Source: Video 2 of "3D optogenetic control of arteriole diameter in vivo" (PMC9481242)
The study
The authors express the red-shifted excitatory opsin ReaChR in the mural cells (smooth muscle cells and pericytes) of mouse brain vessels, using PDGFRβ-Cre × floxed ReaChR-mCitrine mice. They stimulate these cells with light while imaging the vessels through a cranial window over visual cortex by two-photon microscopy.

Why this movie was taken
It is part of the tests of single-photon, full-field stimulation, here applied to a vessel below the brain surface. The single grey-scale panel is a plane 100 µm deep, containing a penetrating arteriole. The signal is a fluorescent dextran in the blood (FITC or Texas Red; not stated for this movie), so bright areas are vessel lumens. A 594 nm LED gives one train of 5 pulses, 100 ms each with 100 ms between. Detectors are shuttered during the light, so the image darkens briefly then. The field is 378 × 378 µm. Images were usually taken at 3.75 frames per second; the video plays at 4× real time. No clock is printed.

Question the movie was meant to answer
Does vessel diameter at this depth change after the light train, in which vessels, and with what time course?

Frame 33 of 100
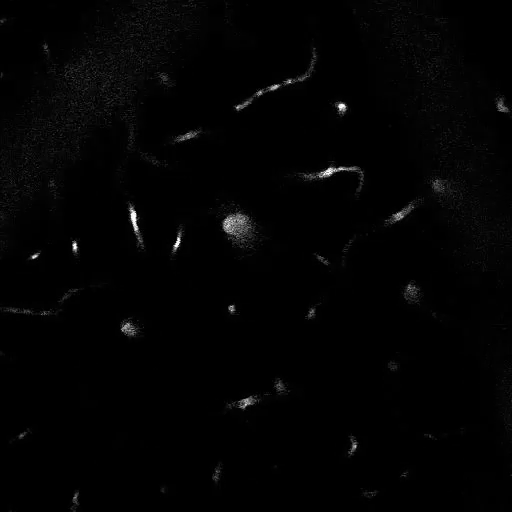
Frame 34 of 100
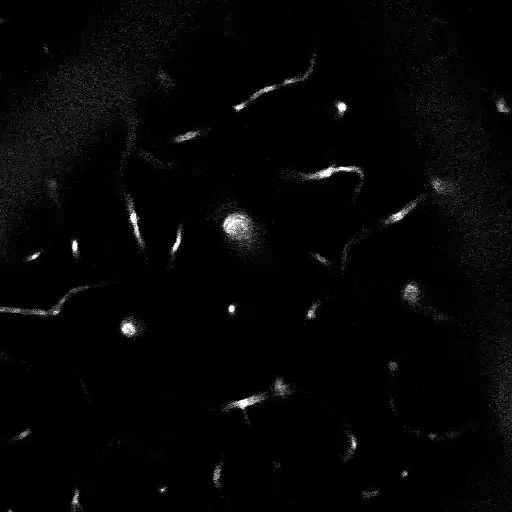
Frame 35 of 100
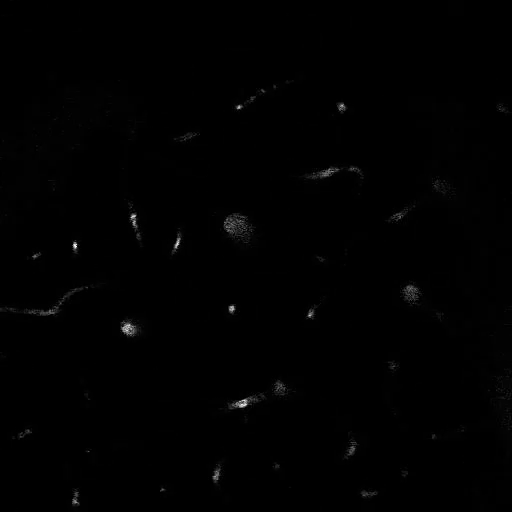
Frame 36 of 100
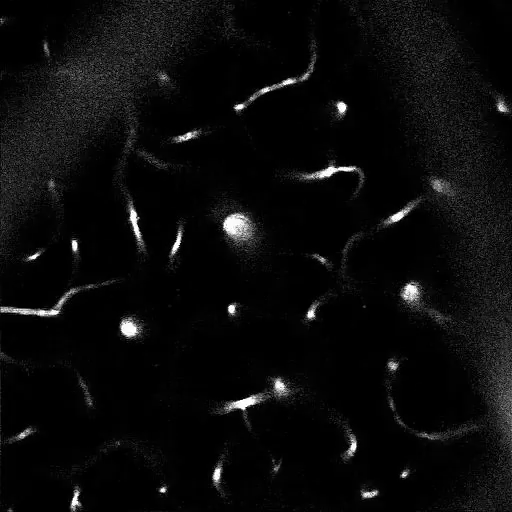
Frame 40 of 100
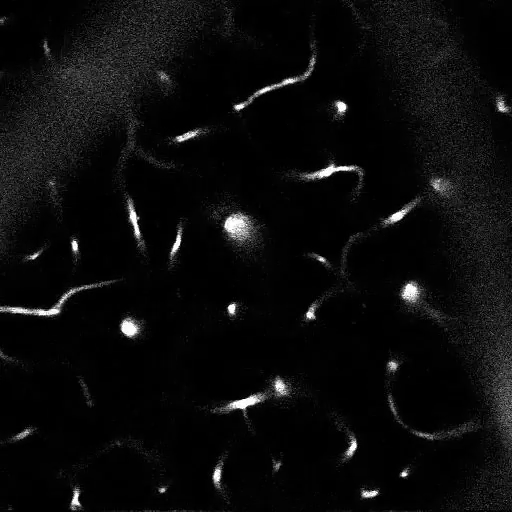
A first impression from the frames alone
A one-second surface light train narrows a vessel 100 µm deep, and the constriction keeps growing for 2-3 s after the light. Frames: the core holds about 20 µm before the light, is already about 18 µm in the first clean image (frame 36), reaches about 15 µm near frames 50-58, and reopens mostly between frames 58 and 67. Established: ReaChR closes within a fraction of a second, so the later narrowing must be set by steps after the channel, such as calcium clearance and actomyosin force. Inference: a brief depolarisation is converted into a contraction several times longer, so closely spaced trains should sum. The result also means enough light reaches responsive wall here, or that constriction started above is conducted down.

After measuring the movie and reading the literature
Light pulses briefly narrow a deep brain arteriole
After one second of light pulses at the brain surface, one arteriole 100 µm down narrowed by about a quarter, with over half of that after the light had stopped, and then mostly reopened, much as the paper itself plots.

Some tests this finding needs cannot be run on these movies. There is no opsin-negative animal under the LED, no z-stack and no calcium signal. What can be measured is one vessel's width.

That vessel does what the first reader described. Before the light it is 20.2 µm wide. In the first clean images it is 10% narrower, in frames 50-57 it is 25% narrower, and at the end it is still 5% narrower. About 60% of the narrowing comes after the light. The course is the same at three thresholds and on four of four axes.

Drift does not explain it: the whole frame moves less than a third of a pixel. Patches away from the vessel move up to 1.6 µm and the vessel's own patch about 2 µm, so a small change of section depth is possible. Of seven other round profiles, one narrowed later and recovered sooner; the rest did not follow the arteriole.

The clock is inferred. The dark frames and the shutter pattern fit about 7.5 frames per second, placing the trough 2-3 s after the light; Fig 2H, if it shows the same run as Video 3, suggests a slightly slower rate.

In Video 3 the same vessel narrows after ten of ten trains, but clear growth after the light appears in only four of ten, mostly early ones. Slow growth therefore belongs mainly to a train given from rest. Summation is partial: the second trough is deeper than the first, and then a plateau follows. Pial arterioles narrow in three of three cuts in Video 1. A YFP mouse given two-photon light does not respond in three of three cuts, and the paper plots flat LED controls.

The best explanation is smooth-muscle contraction started by the opsin. ReaChR current decays in 137-212 ms, so a later step probably sets the slow phase; which one is untested. Isolated aortic rings with ChR2 relax as soon as light stops, so the delay is not universal. Conduction along the vessel also remains open.

The result is ordinary here. Fig 2F plots it at 100 and 300 µm, although its trace reaches 15% against 25% in this movie, a difference I could not resolve. Fig 3B and Fig 11 supplement 1 also show narrowing that continues well after light onset.

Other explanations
1. Only the section depth of a slanted vessel changed: about 3% as main cause. For: one-sided capillary shifts; the vessel patch moves about 2 µm, though shrinkage itself biases that number; 1 neighbour also narrowed. Against: 4 of 4 axes shrink, the neighbours did not narrow together, and it repeats in 10 of 10 trains. A small contribution cannot be excluded. 
2. Shutter recovery or display: under 1%. Narrowing grows for about 15 frames after brightness is back, while other profiles widen. 
3. Light or heat without opsin: under 2%. YFP vessels are flat under LED; the abstract of PMC5290324, not opened, reports that light alone dilates. This movie has no such control. 
4. Constriction arriving from elsewhere along the vessel: perhaps 25% as a contributor, not tested here. Fig 7 shows narrowing 150-175 µm above a two-photon spot, strongest at high power, which may be spread of light or of the response.

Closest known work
Nearest: PMC9481242 (source, opened): same stimulus, vessel class and time course; nothing of substance is left as new. 
PMC10771846 (opened in passages): ChR2 in NG2 mural cells, 0.3-3 s light, blood flow lowest at about 9-12 s. Same: response outlasts light. Differs: opsin, flow not diameter. 
PMC5979753 (opened in passages): ChR2 smooth muscle, isolated aortic rings; relaxation begins at once when light stops. Differs: no further contraction, which speaks against a universal delay. 
PMC5067533 (opened in passages): ReaChR decay times only. 
PMC5290324 (abstract in search only): light alone dilates naive vessels.

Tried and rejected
First boxes for comparison vessels were misplaced by the title-bar offset and were redone; only the central vessel and no comparison counts from a check. Local displacement failed on a software argument, redone in a check. Diameters in dark frames 29-35 were discarded because dimming moves the threshold. The nominal 3.75 frames/s was rejected for this file: the dark period would last 1.9 s. Video 1 shows an apparent later overshoot of 4-10%, which Fig 2C does not; my edge threshold depends on local brightness, so I make no claim. My earlier statement that the response repeats after all trains was split: the narrowing does, growth after the light is clear in only 4 of 10.

